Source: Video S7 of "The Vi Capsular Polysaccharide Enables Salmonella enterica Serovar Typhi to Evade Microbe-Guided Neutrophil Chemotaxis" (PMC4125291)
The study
The authors hold single human or mouse neutrophils on a micropipette, bring bacteria close to them in medium containing serum, and film how the cell behaves. They compare different bacteria, including Salmonella enterica serovar Typhi with and without its Vi surface capsule, and different serum and host-cell conditions.

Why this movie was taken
It tests a mouse neutrophil with wild-type, capsulated S. Typhi (strain Ty2). Neutrophils and serum came from pooled blood of BALB/c mice. The bacteria are held by laser tweezers (an optical trap, not itself a visible object) and moved close to the neutrophil, which is held by suction at the tip of a glass micropipette (inner diameter 2-3 µm). At the end of the experiment the suction is relieved to release the cell. Single panel, greyscale transmitted-light view, no fluorescent marker described. No clock or scale bar is visible in the two frames seen; frame interval and pixel size are not given.

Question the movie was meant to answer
Does the mouse neutrophil respond in shape to these bacteria when they are brought near, and if so, how and where on the cell?

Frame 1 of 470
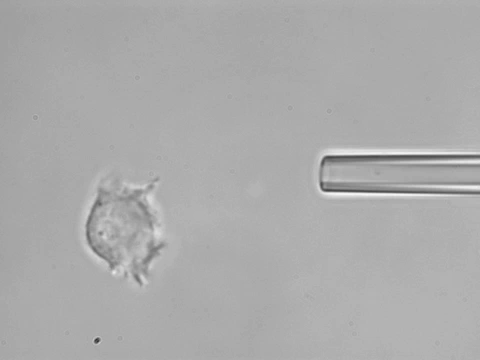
The system is a mouse neutrophil, a phagocyte that finds bacteria by their chemical trail. In other work, neutrophil receptors bind bacterial formyl peptides and C5a, the fragment released when serum complement is activated on a microbe. Signalling through Gi proteins, PI3K and Rac then drives Arp2/3-dependent actin assembly on the side receiving more signal, and a pseudopod grows toward the source. Held human neutrophils do this toward a yeast particle without touching it, and the pseudopod responds quickly when the particle is moved [PMC3551912]. The Vi capsule of S. Typhi is known to limit complement deposition [PMC12068720], so it could weaken the C5a cue. Holding the cell prevents crawling, so any directional response to a trapped bacterium should appear as a local protrusion.

At the start, the neutrophil is still free and the pipette is empty. The cell is not a quiet sphere: its cortex is smooth and rounded on the side away from the pipette, while ruffles and spiky projections extend from the rest of its margin, probably supported by actin. This suggests prior activation, perhaps from isolation, serum or contact with the chamber floor; one frame cannot show whether it is crawling. No bacterium is recognisable near it, so nothing visible here explains the ruffles. Later protrusions must therefore be judged against this active baseline.

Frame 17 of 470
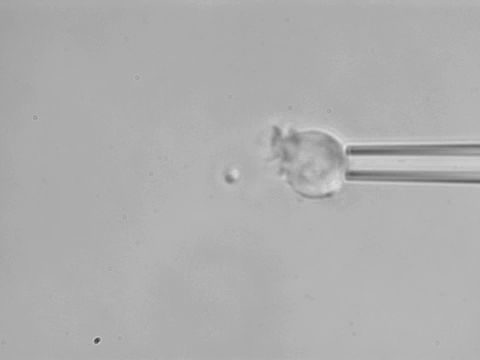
The neutrophil is now held by suction, and the test bacterium has been brought to well within one cell diameter, but the cell has not clearly built a pseudopod toward it. A tuft of ruffles was already present on the free side while the small refractile body, probably the trapped S. Typhi, was still more than two cell diameters away, so the bacterium's approach cannot have started it. After the approach, the ruffles occupy more of the margin facing the bacterium, while the lower flap near the pipette becomes less distinct and the body rounder. This may be early polarization, with receptor signalling favouring Rac-driven actin assembly on the near side as cortical tension rounds the rest. Ongoing spontaneous ruffling or slight cell rotation could look the same, and a focus change may hide the flap.

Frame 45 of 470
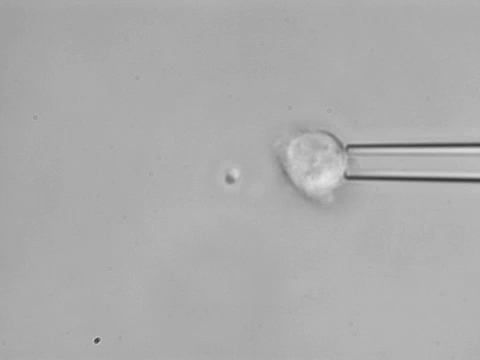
The neutrophil appears to be losing the ruffled front it had on its free side, without building a pseudopod toward the bacterium. The spiky tuft first shortens into a broad, low lobe. Its fringe then fades, leaving a rounder body with a smoother margin facing the S. Typhi, which stays in place with a slightly wider gap to the cell. If the ruffles really retracted, branched actin was probably disassembling faster than Arp2/3 rebuilt it, letting cortical tension pull the membrane back. This would fit pre-existing activation fading, with no chemotactic signal yet strong enough to sustain a front.

The pipette and cell also shift in focal depth, so some ruffles may have only moved out of view. A small nub now visible on the cell's lower side, away from the bacterium, could be the earlier flap reappearing or a new protrusion.

The early polarization suggested earlier is weakened, because the near-side ruffling did not visibly persist or extend.

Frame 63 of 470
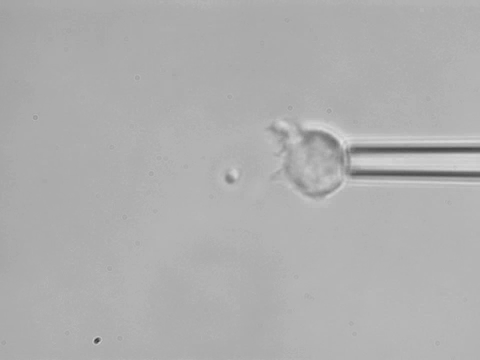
The neutrophil is again pushing out membrane on its free side. The refocus at the start of the interval already shows a short tuft on the shoulder farthest from the pipette mouth, so the front I described as fading had shrunk and slipped out of the visible slice, but was not gone. That tuft then lengthens while the focus stays steady, which favours real protrusion, though cell rotation is possible. Meanwhile the nub on the lower side sharpens to a point, then shrinks back into a rounded margin. Arp2/3-driven assembly probably wins at one site while cortical tension flattens the other, as expected if protrusions compete for membrane and actin.

The largest tuft points obliquely past the S. Typhi rather than at it. Finer spikes now emerge from the margin more directly facing the bacterium, one of them before the final refocus, which then makes them all sharper. This could be weak sensing of a diffusing cue such as C5a, but the tuft lies where ruffles existed before the bacterium arrived, so a persistent intrinsic front explains it equally well. No pseudopod has reached the bacterium.

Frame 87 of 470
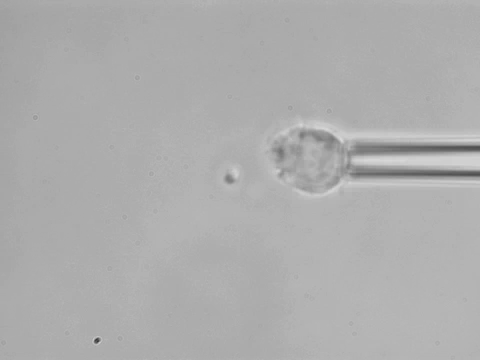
The neutrophil is consolidating its scattered protrusions into one broad front and shifting that front toward the bacterium-facing side. The spikes nearest the S. Typhi first thicken at their bases, then merge with the tuft as the cell body fills in behind them, leaving a wide lobe still aimed past the bacterium. The lobe's ruffled, dense tip then swings down the free margin until it lies almost opposite the pipette, much closer to the bacterium's direction. Much of this swing precedes the final refocus, though that refocus blurs the lobe's true edge.

Broad Arp2/3-branched actin has probably replaced separate spikes, with Rac activity moving along the existing front. Neutrophils can steer an established front this way in chemoattractant gradients, so this is better evidence for sensing than the earlier oblique tuft. Wandering of an intrinsic front or rotation of the held cell could still explain it. The lobe reaches no farther outward than the former tuft, and a clear gap to the bacterium remains.

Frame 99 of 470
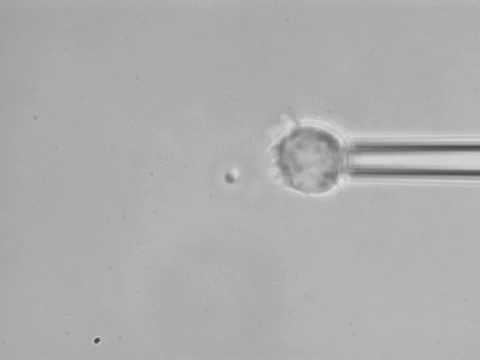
The neutrophil is drawing its broad lobe back into the body and restarting protrusion on the shoulder, so its front is not holding on the S. Typhi. While focus is steady, the lobe flattens and the body rounds. A fine spike on the shoulder farther from the bacterium lengthens into a tuft, joined by pale ruffles after the last refocus, which may exaggerate them. A thin projection beside the pipette mouth appears and then fades.

Cortical myosin tension and actin disassembly probably pull the lobe in while Arp2/3- or formin-built actin pushes out the new tuft. This front turnover looks more like intrinsic, excitable protrusion than a front anchored by C5a. A weak cue remains possible because small ruffles persist on the near margin, but no pseudopod extends across the gap.

The swing toward the bacterium I described earlier is less secure, because in another focal plane the lobe still pointed obliquely past it.

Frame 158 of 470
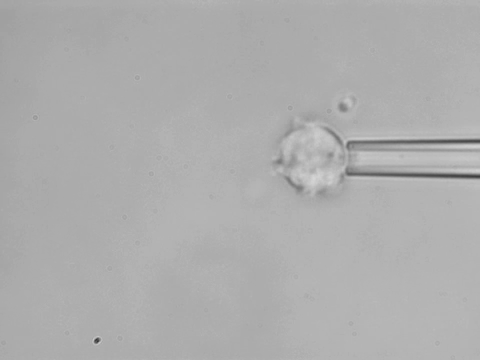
The neutrophil again gathers its protrusions toward the S. Typhi, then loses most of that front while the bacterium is still in place. The shoulder tuft first gives way to a broad, flattened front across the free margin. Spikes then concentrate at its lower corner, and the body tapers there into a single point on the bacterium's side of the cell, the most directional shape so far. The cell then returns to a rounder form with short projections. Arp2/3-built actin was probably redistributed along the margin, then disassembled while cortical tension rounded the cell. Repeated refocusing exaggerates the point, but at matching depths the corner tuft is present before and nearly gone afterwards, so its loss is at least partly real and cannot be a response to the bacterium leaving.

This second swing makes weak sensing, perhaps of C5a, somewhat more plausible than my last note allowed, but a front that collapses with the source still beside it is not anchored by a strong cue. Wandering of an intrinsic front remains possible.

The trapped bacterium, drawn away only after the rounding, now sits beside the shoulder near the pipette, closer to the cell than before. The nearest cortex is still smooth, while small spikes remain elsewhere. A new protrusion there would be stronger evidence of directional sensing, because the earlier fronts formed mainly on the free side.

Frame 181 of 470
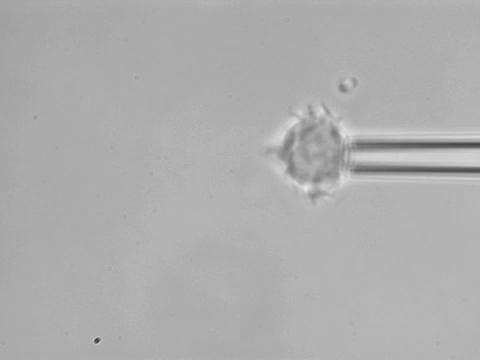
The neutrophil has switched from a rounded state to pushing out membrane at three sites at once, and only one of them faces the S. Typhi. While focus is steady, a spiky tuft grows on the near shoulder, the free-end projection lengthens into a sharp point, and a third tuft emerges on the side opposite the bacterium. A thin curved sheet, probably a ruffle of branched actin, also lifts between the free end and the near shoulder, then narrows as the spikes lengthen. Actin is probably assembling in separate cortical patches, with bundled filaments supporting the spikes, rather than concentrating in one Rac-driven front.

The near tuft is the kind of new protrusion I was looking for, but its opposite partner weakens it as evidence of direction. C5a or another cue could be raising activation all round without a steep enough gradient to pick a winner; spontaneous ruffling would look the same. The near tuft keeps growing after the bacterium is shifted slightly farther away, but does not bridge the gap. Cortex nearest the pipette stays smooth until the final refocus, which makes the spikes there hard to date.

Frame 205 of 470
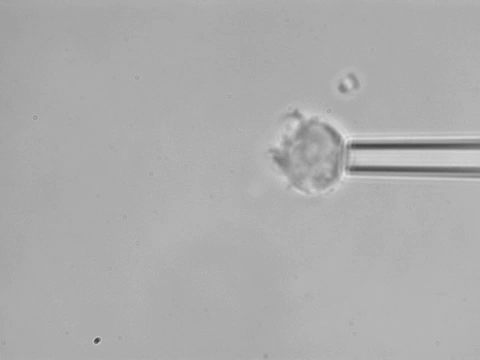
The neutrophil is reducing its three competing protrusion sites to a ruffled front on the free side, and the cortex nearest the S. Typhi goes smooth. The spikes facing the bacterium shorten and vanish, while a forked projection grows from the shoulder farther from the pipette. The free-end point first blunts, then rebuilds as a broader ruffle. The opposite tuft shrinks to a thin spike beside the pipette, then also retracts. Most of this happens in fairly steady focus, so real retraction is likely. Spikes above and below shift in the same rotational sense, so slight cell rotation may contribute, but it would not explain their loss.

Arp2/3-built actin is probably winning on the free side, while cortical actomyosin smooths the rest.

The bacterium stays close to the near shoulder, so losing that tuft weakens my reading of it as directional sensing. The front's return to its earlier location favours an intrinsic polarity over a strong C5a gradient.

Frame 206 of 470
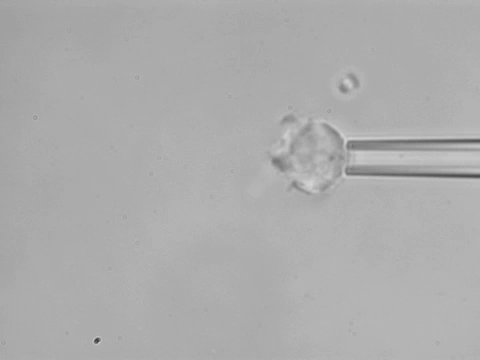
The neutrophil has not visibly remodelled in this single-frame step. The pipette and cell change focus together while the trapped S. Typhi looks the same, so the cell has probably been shifted in depth relative to the bacterium. The apparent changes in its ruffles mostly show a different slice of the same surface, not new actin assembly.

That slice is still useful. The free-side front persists at this depth, with the shoulder projection and the free-end ruffle both present, so it is probably a three-dimensional set of folds supported by branched actin. A short spike on the lower free margin, only faint before, is now distinct, so the front may be wider than I described. The cortex nearest the bacterium stays largely smooth in both planes, making it less likely that a pseudopod there was simply out of focus. Any change in vertical separation could alter a diffusing cue such as C5a, but one frame is too short to judge a response.

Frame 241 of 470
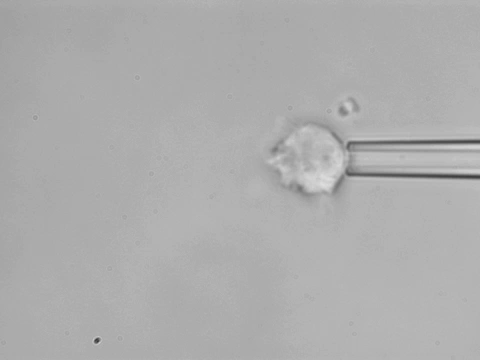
The neutrophil is protruding on the side away from the S. Typhi, even though the bacterium now sits much closer to its near shoulder. Early in the interval the bacterium is moved in and then held there. The facing cortex stays smooth and rounded, while a flap on the opposite flank, near the pipette, swells, sharpens to a point and then shrinks to a faint trailing wisp. Its growth occurs in fairly steady focus, so it is probably real: a burst of Arp2/3-driven actin assembly that disassembly and cortical tension then pull back. Rotation alone is unlikely, since the free-end ruffle keeps roughly its place.

The shoulder projection is lost as the flap rises, perhaps through competition for actin and membrane, although the initial refocus obscures that loss. A pale fold there at the end may be regrowth or an out-of-focus ruffle.

A steep C5a gradient should have favoured the near side, so this response further supports intrinsic ruffling. Weak, nondirectional stimulation remains possible.

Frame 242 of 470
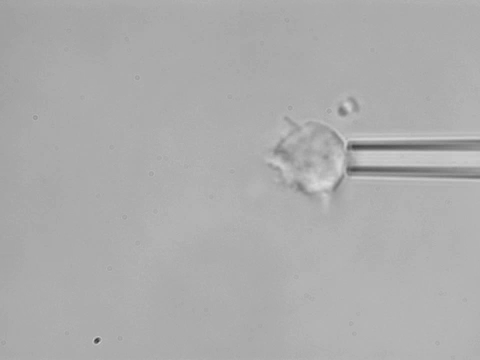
The neutrophil has not measurably remodelled in this single-frame step. The pipette and cell change focus together while the trapped S. Typhi looks the same, so the cell has probably been shifted in depth again, and the new detail comes from a different slice of its surface.

That slice settles one doubt: the pale fold on the shoulder farther from the pipette is a real, finger-like projection, probably held up by bundled actin. I called the shoulder projection lost as the opposite flap rose, but it may have persisted out of focus or regrown, so the idea that the two compete for actin and membrane is weaker. The faint wisp on the flank away from the bacterium is likewise a thin extension, so that flap had not withdrawn as fully as I implied.

The free-end ruffle persists, and the cortex facing the bacterium is smooth in both planes. Protrusions therefore remain on several sides but not toward the S. Typhi, which still favours intrinsic activity over a steep C5a cue.

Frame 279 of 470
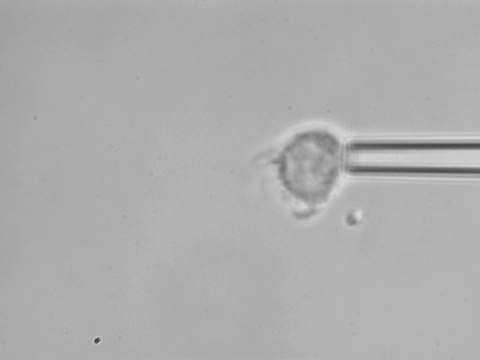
The neutrophil changes its protrusion pattern as the S. Typhi is carried to its opposite flank, and its most prominent lobe is now near the bacterium's new side. The shoulder finger and the wisp on the opposite flank shorten, mostly while the bacterium is still at its old position. Once the bacterium has been taken away, a ruffled patch at the lower free margin swells into a rounded, pale-centred lobe. The pipette's focus barely changes, so this growth is probably real, and it is complete before the bacterium arrives on that side, so the bacterium's presence there cannot have started it. The lobe could be a pressure-driven bleb or a curved ruffle built by Arp2/3.

It shifts along the margin toward the pipette and, after the bacterium arrives, flattens into a curved fold as the body tapers behind it. The free-end ruffle first flattens, then a new pointed projection grows in nearly the same place, so simple rotation of the whole cell is less likely. Rac activity may be moving toward a C5a cue, but the shift began before the close approach. This slightly reopens directional sensing, which I had disfavoured; the fold has not crossed the gap.

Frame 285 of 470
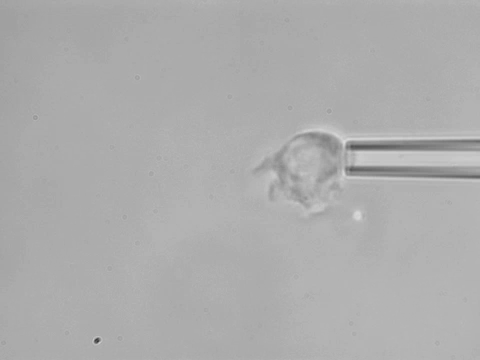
The neutrophil has ruffles over much of its free and lower margins, including the flank facing the S. Typhi, but it has still not sent a pseudopod across the gap. An early refocus reveals most of this at once, so the newly visible folds were probably already there. The smooth, tapered flank I described last time was at least partly a matter of focal plane.

At similar depths, the curved lower fold draws in slightly, while the cortex between it and the pipette becomes more irregular around a small nub. The free-end projection persists as a pointed flap with a hooked fold beneath it. Branched actin is probably turning over locally at several sites, with cortical tension pulling the fold back.

The near-side roughening could reflect weak sensing of C5a, but ruffles elsewhere fit general activation equally well. The bacterium's change to a compact bright spot probably reflects tilting or a depth shift in the trap.

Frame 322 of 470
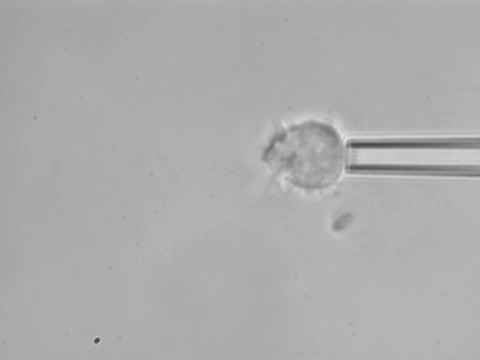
The neutrophil is rounding up and pulling its activity back to the free end, while the flank facing the S. Typhi keeps only a fringe of short spikes. The curved lower fold goes first, fading over several frames while the pipette's focus stays steady, so its withdrawal is probably real: actin disassembly and cortical tension drawing it in beside the bacterium. The trapped body changes from a compact bright spot to a faint ring and then a sharply outlined rod as it is drawn away, so it is probably the same bacterium shifting in depth and turning on its side. It is then brought back toward that flank.

With the rod held nearby, the free-end finger and hooked fold give way to a compact, dense ruffle, probably branched actin gathered into a shorter front. Spikes, perhaps bundled filaments, also stand on the flank opposite the bacterium, where one near the pipette becomes distinct and then fades. The near-side fringe is therefore not specific to the bacterium, even though a tiny nub now lies on that side beside the pipette.

The lower fold's failure to persist weakens the directional reading I had reopened. General activation with an intrinsic front fits better than a steep C5a cue, and no pseudopod crosses the gap.

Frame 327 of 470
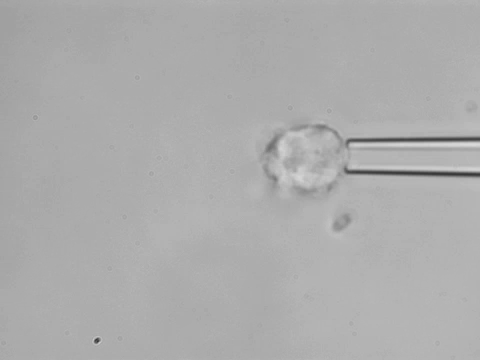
The neutrophil has not clearly remodelled over these few frames. The pipette and cell move out of one focal plane, back, and out again, while the S. Typhi rod stays in place with only a slight change in appearance. When similar depths are compared, the cell keeps its compact free-end ruffle, its round body and the fringe of short spikes facing the bacterium. The ruffle's loss of crispness at the end is therefore mostly a different slice of the same folds, not actin disassembly.

The other slice does refine one detail: the tiny nub beside the pipette now looks continuous with the near-side cortex, so it is probably a short membrane projection on the cell rather than loose material. Its position near the bacterium would fit weak local sensing, but it has not visibly lengthened, and similar spikes stood on the opposite flank earlier. A strong C5a cue should eventually produce a growing pseudopod here; this interval is too short to exclude a slow response, but none has begun to cross the gap.

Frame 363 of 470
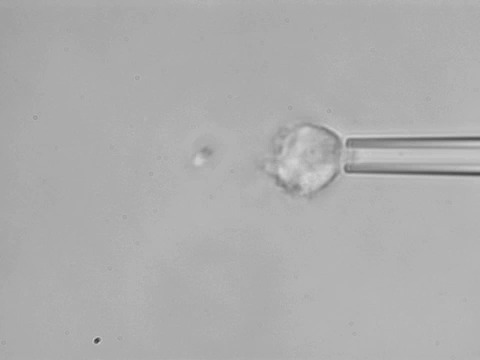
The neutrophil sends out and then withdraws another front on its free side, while the S. Typhi sits beside its flank. After an initial refocus, the free-end ruffle lengthens into a sharp point with a second prong beneath it. Both then shift along the margin somewhat toward the bacterium's side, shorten and merge into a low ruffled corner. Focus is steady for most of this, so growth and retraction are probably real: Arp2/3-branched actin first outpaces cortical tension, then loses to it. Their shared direction of movement could be steering by a weak C5a cue, or slight cell rotation.

The flank closest to the bacterium stays smooth, so the tiny nub beside the pipette did not become a pseudopod. Retraction also starts before the bacterium is moved, so losing a nearby cue did not trigger it.

The bacterium now lies beyond the free end, roughly two-thirds of a cell diameter away. The short projection facing it is probably left from the earlier point; only renewed growth there would suggest sensing, and even that would coincide with the intrinsic front.

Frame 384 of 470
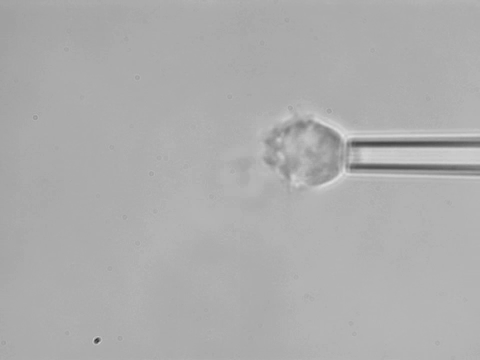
The neutrophil meets the S. Typhi at its front for the first time, yet shows no sign of seizing it. After an initial refocus, the short projection opposite the bacterium sharpens and forks. A free rod, probably another bacterium, drifts past the shoulder to the trap, where the trapped body then looks larger or has been exchanged. The trapped body is next brought up to the forked spikes twice, overlapping or touching them in this view, and each time it is drawn clear again. A later, blurred approach also overlaps the margin, but its depth is uncertain.

The spikes bunch up during contact and reappear afterwards, so the bacterium may have bent them rather than made them grow. No cup forms around it, no tether is drawn out as it leaves, and it is not carried into the cell. Neutrophil uptake normally needs receptors such as CR3 and Fc receptors to grip complement fragments or antibody on the target. A poorly opsonised, capsulated surface would fit this lack of grip, but contacts of one to two frames may simply be too short, and the trap may have pulled the bacterium off.

From about the first contact, the forked projection broadens into a crown of short spikes and then a low, knobbly front, with fine spikes on the shoulder. Pipette focus is fairly steady, so Arp2/3-branched actin is probably turning over across a widening patch. Contact or weak C5a sensing may have promoted this spread. It arises at the habitual front, however, and extends beyond the side facing the bacterium, so intrinsic ruffling fits as well.

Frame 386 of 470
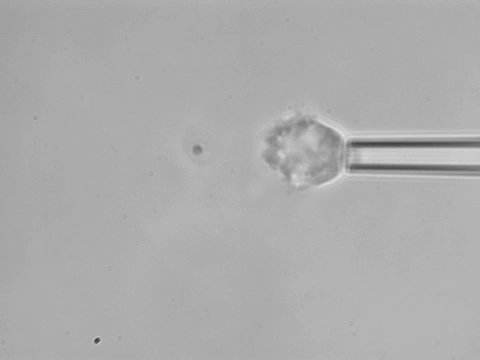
The neutrophil keeps the same low, knobbly front over these two frames, with no lasting growth toward the S. Typhi. For one frame a pale-centred point juts from the free end while the cell and pipette are slightly displaced; both return to place in the next frame and the point is gone. A real pseudopod would need actin to assemble and disassemble within about one frame, and the folds beneath it look nearly unchanged, so this is more likely an out-of-focus bacterium overlapping or briefly touching the margin. A very brief membrane protrusion cannot be excluded, because the frame interval is unknown.

A compact rounded body now lies opposite the free end, a little less than a cell diameter away. It is probably the bacterium seen end-on in the trap, either the earlier one or a replacement. It faces the neutrophil's habitual front, so ruffling there will remain a weak test of C5a sensing unless a pseudopod extends farther than the earlier ones.

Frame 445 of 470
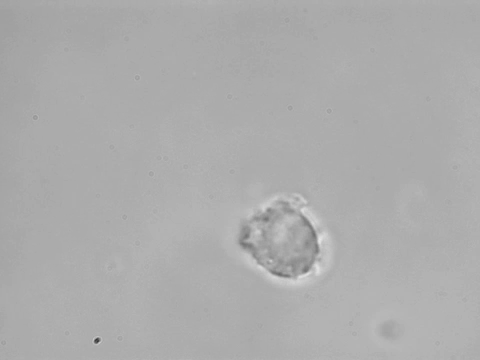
The neutrophil keeps protruding after its test bacterium is withdrawn and suction has ended, so this activity does not need a nearby S. Typhi. The trapped bacterium is first carried more than two cell diameters away and then lost from view. Tufts lengthen on both flanks while the free end becomes comparatively blunt. Actin assembly has probably shifted to opposite cortical patches, with bundled filaments in the spikes, rather than following a single external cue.

The release itself is visible: the cell comes off the pipette tip, moves away through several focal depths as a rounded body still carrying a shoulder tuft, and leaves the field. A defocused cell then comes back into view well below the pipette's plane. It is probably the same neutrophil settling toward the chamber floor. A small point on its rounder margin becomes a longer tapered projection, then a blunt, ruffled nub, while a separate tuft and a ragged fringe occupy the opposite side. A small free body, perhaps a bacterium, passes near the tuft rather than the projection, so the projection does not point at it. Focus changes exaggerate these differences, but several active sites clearly remain.

The cell is therefore viable and motile at its surface, which makes paralysis a poor explanation for the missing pseudopod. Intrinsic or generally primed ruffling fits best; release or contact with the floor could also stimulate it.

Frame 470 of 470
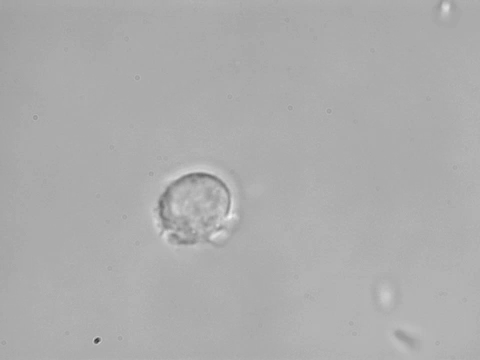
The released neutrophil keeps remodelling its surface without settling on one front. The blunt nub recedes as the body rounds, spikes appear on the opposite shoulder, and by the end that shoulder is smooth while a ruffled lobe and a smooth oval stand on the lower margin. The oval may be a small bleb or fold, though a bacterium overlapping the edge cannot be excluded. Arp2/3-built actin is probably still turning over in shifting patches, with cortical tension smoothing the rest, although refocusing and rolling of the free cell could mimic part of this switch.

The cell also changes place, but this is not clear crawling. Its first large shift is shared by a distant blurred body, so flow or stage movement probably caused it. Its later drift is away from the free rods, probably bacteria, that come into view, and the cell develops no sustained elongated shape.

The neutrophil ends viable and protrusive. Across the movie, it never extended a sustained pseudopod across the gap to S. Typhi, and when the trap brought the bacterium to its spikes it came away again without visible uptake. That fits a weak C5a cue, as expected if Vi limits complement activation, but this movie alone cannot show that Vi is responsible.

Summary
Neutrophils find microbes by sensing diffusing cues such as formyl peptides and complement C5a. In other work, uneven receptor signalling through Gi, PI3K and Rac directs Arp2/3-driven actin assembly, so a pseudopod grows toward the source. Held human neutrophils send such a pseudopod toward a yeast particle, and it responds quickly when the particle is relocated [PMC3551912]. Vi limits complement deposition on S. Typhi [PMC12068720] and could weaken that cue.

This mouse neutrophil was already ruffled while free (frame 1) and kept protruding once held (by frame 17). Its front repeatedly grew, wandered and retracted, mostly on the free side. It swung toward the S. Typhi (63-87), was drawn back as a shoulder tuft grew (by 99), then tapered toward the bacterium's side and rounded up again before the bacterium was moved (99-158). With the bacterium beside one shoulder, tufts arose at three sites (158-181), the facing tuft was lost (by 205), and a flap grew on the opposite flank (206-241). A lobe swelled at the lower margin before the bacterium reached that flank, and then did not persist beside it (242-322). The free-end front advanced and retracted again (327-363). The bacterium was then brought up to the front spikes and drawn off again without visible uptake, while the front broadened (363-384). After the bacterium was withdrawn and the cell released, ruffling continued (386-470). Actin assembly and cortical tension probably drove this turnover.

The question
The neutrophil changed shape throughout, but I saw no sustained pseudopod directed at the S. Typhi. Its ruffles and spikes favoured the free side, wherever the bacterium was held. Frame 99 shows the bacterium opposite the free end while the main tuft stands on the shoulder; frame 241 shows smooth cortex facing a close bacterium; frame 327 shows only short spikes facing it on the other flank. Protrusion before the approach (1) and after release (470) argues against dependence on a nearby bacterium.

The study's companion movies help to calibrate this. A mouse neutrophil tested with the non-capsulated mutant (Video S8) was also ruffled before capture, but built far larger fronts, up to about a cell body long, several of them on the side facing the bacteria and others not. A human neutrophil tested with capsulated S. Typhi (Video S3) stayed nearly round. This cell's protrusions were small beside those in S8, which fits a weaker stimulus from capsulated bacteria, but each is a single cell and the S8 target became a clump.

The movie answers partly: it shows no strong directional response in this cell, but refocusing, ongoing ruffling and brief swings toward the bacterium (63-87, 99-158) leave weak sensing possible. It cannot show that Vi is the cause, or that C5a is the missing cue: in human serum, removing Vi raised C3a production but did not detectably raise C5a [PMC12068720].

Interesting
1. The free-side front kept returning after retraction (45-63, 181-205, 327-384). This could reflect a polarity memory, or suction and pipette contact suppressing protrusion nearby. I am confident of the recurrence, unsure of the cause. Holding the same cell at different sites, without bacteria, while imaging Rac and actin reporters would separate these.

2. The cell was ruffled before capture and after release (1, 445-470). Isolation or serum may have primed it, and high baseline activity could mask a shallow gradient. Confidence is high for the activity, low for priming. Comparing resting cells in fresh and heat-inactivated serum, with and without C5a receptor blockade, would test this.

3. The bacterium reached the front spikes at least twice in this view and came away each time (374-382), and the front broadened from about then. Poor opsonisation could deny the cell a grip, but the contacts were brief, the trap pulls, and overlap in depth is possible. Confidence is moderate for the approaches and low for the cause. Timed contacts with capsulated and non-capsulated bacteria, while staining bound C3b and measuring the force needed to detach them, would test this.

